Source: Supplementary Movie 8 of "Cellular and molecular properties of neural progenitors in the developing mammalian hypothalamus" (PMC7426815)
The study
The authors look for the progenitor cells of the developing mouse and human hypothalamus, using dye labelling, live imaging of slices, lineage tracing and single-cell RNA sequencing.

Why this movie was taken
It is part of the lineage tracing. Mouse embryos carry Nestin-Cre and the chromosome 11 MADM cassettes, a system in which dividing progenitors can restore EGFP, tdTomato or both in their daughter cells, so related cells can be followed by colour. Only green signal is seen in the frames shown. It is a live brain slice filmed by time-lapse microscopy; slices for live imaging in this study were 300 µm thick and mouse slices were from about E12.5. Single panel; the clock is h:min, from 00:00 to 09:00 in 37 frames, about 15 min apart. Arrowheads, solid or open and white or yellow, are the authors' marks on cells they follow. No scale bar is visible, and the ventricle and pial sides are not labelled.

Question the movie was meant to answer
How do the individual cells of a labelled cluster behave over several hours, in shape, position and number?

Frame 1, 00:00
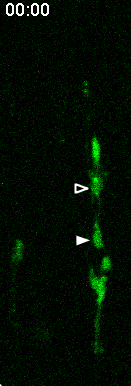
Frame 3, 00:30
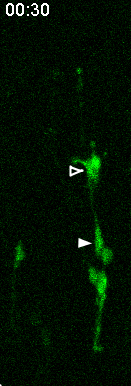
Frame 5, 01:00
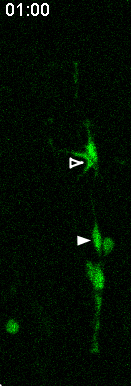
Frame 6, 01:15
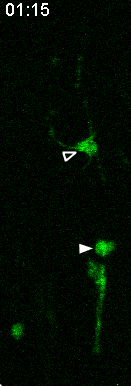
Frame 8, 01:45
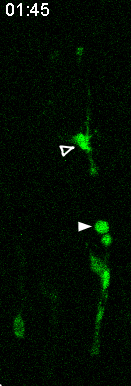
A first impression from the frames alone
One fine radial fibre may persist through the progenitor's division and end up with the outer daughter. Seen: a thin link joins the progenitor to the older cell at the start, a faint thread lies below the spot at 00:30 to 01:00, and by 09:00 an unbroken fibre runs from the outer daughter past the older cell to the spot. The spot keeps its place in the moving tissue throughout, so its apparent early advance was not tip growth. Inference: it may be a fixed swelling on a pre-existing fibre that dimmed in mitosis, and part of the older cell's 'straight branch' may have been this fibre. Established: radial fibres can thin almost to invisibility in mitosis and be inherited unequally. If so here, two equal-looking daughters differ in fibre inheritance, pointing to a radial glia-like mother. Regrowth along the older cell's abandoned track remains an alternative.

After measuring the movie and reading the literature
Fibre inheritance by outer daughter: suggestive, not shown
In one filmed division, a faint thread seen on one line before the cell divided is seen on that line again about six hours later, joined to the outer daughter, but it cannot be detected for most of the time between, so inheritance of an old fibre is possible and not shown, and that behaviour is already known for such cells.

What cannot be shown comes first: nothing here tells which cell owns the thread, or that the early and late threads are one object. The evidence is one division in one clone, in a maximum projection taken with a 10x objective.

In this E11.5 hypothalamic clone, a mantle-zone radial glia-like cell (hmRG) rounds up, divides by 03:00 and leaves two daughters in the column, while an older clone-mate climbs and then turns sideways. The question is whether one fine fibre survives and passes to the outer daughter.

The two ends hold. The distant spot rides with the tissue, 186 +/- 3 px from an unrelated round cell. In the first 1.75 h a thread hangs below it (p = 0.002), gone by 02:00, about 45 min after the mother is first seen round. At 08:30-09:00 a nearly gap-free line runs from the outer daughter past the older soma to the spot, on the same spot-centred line.

The middle does not hold. Nearer the spot, 0 of 4 averaged windows between 01:45 and 07:45 exceed blank tissue; further down 1 of 4 does, the one that still includes the early thread. Threads added to these frames at half to two thirds of the early strength are recovered, so a fibre of unchanged brightness would have been seen. No mitotic fibre appeared in frames 6-12 around the progenitor either. The older cell's straight branch is not this fibre: it lies 8-12 px aside, passes the spot and later withdraws.

Two readings remain close. A thinned fibre may have been inherited: in 2 of 2 early frames the part nearer the spot relights first, though only 1 of 2 passes a stricter null. Or the daughter regrew a process along an old track, which the long dark interval favours. Of five other movies opened, one (Movie 4) shows an hmRG fibre dimming and brightening in the outer daughter, within about 30 min; in Movie 3 the process is lost.

The paper calls the mother an hmRG and prints these frames without comment on the thread. Its Supplementary Fig. 2b shows one monopolar and one non-hmRG daughter elsewhere; Figs 1 and 2 and Supplementary Fig. 3 add nothing on this division. Thinning, retention by one daughter and regrowth by the other are described for human radial glia (PMC5290330), and in human bRG cells inheritance does not predict fate (PMC11098750).

Verdict: real endpoints, undemonstrated continuity, known behaviour, low interest.

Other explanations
(a) Regrowth, about 0.3: the outer daughter grew a new process along the track after 07:45. For: the long dark interval with a working positive control; the older cell's nearby branch advances and withdraws; neuroepithelial daughters regrow processes (PMC5290330). Against: part nearer the spot lights first and no climbing tip was seen, though 15-min frames could miss one.
(b) Older cell, about 0.2: the early thread was its leading process and the late line is partly its trailing process. For: early thread meets its upper pole; it stays bridged to the line at 09:00. Against: its upper branches in frames 8-29 lie about 10 px aside.
(c) Another cell's fibre in projection, such as an hRG cell of the clone, about 0.1. For: one separate faint thread rises from an hRG cell (by eye). Against: it passes about 10-25 px left of the outer daughter's line.
(d) Drift or display artefact: very unlikely for the endpoints; landmarks co-move and blank tissue is lower.

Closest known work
Nearest: PMC5290330 (opened). Human radial glia keep the basal fibre in M-phase; it thins until nearly undetectable except for varicosities, one daughter keeps it and it thickens, the other grows its own along it (12 cells with this pattern). Same: the whole proposed mechanism. Different: human telencephalon, ventricular cells. Left as new: only the length of the dark interval and the older cell on the track, both from one cell.
PMC11098750 (opened): basal-process inheritance in 79 organoid and 82 fetal asymmetric human bRG divisions; no correlation with fate. It warns against reading fate from the fibre.
PMC7426815 (source, opened): Movie 4 / Supplementary Fig. 2b, the same in a mouse hmRG. Different: adenoviral label, no older cell on the fibre.
Not opened: PMC7822038 (review).

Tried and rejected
Minimal-path contrast from spot to older soma mixed the thread with the older cell's branch; replaced by spot-aligned lanes. Averaging mitotic frames 6-12 around the progenitor showed only the older cell's variable trailing process and no mitotic fibre, which speaks against the finding. Nulls crossed by other processes were unstable, so blank-tissue nulls with added synthetic threads were run. Two scripts failed on coding errors.

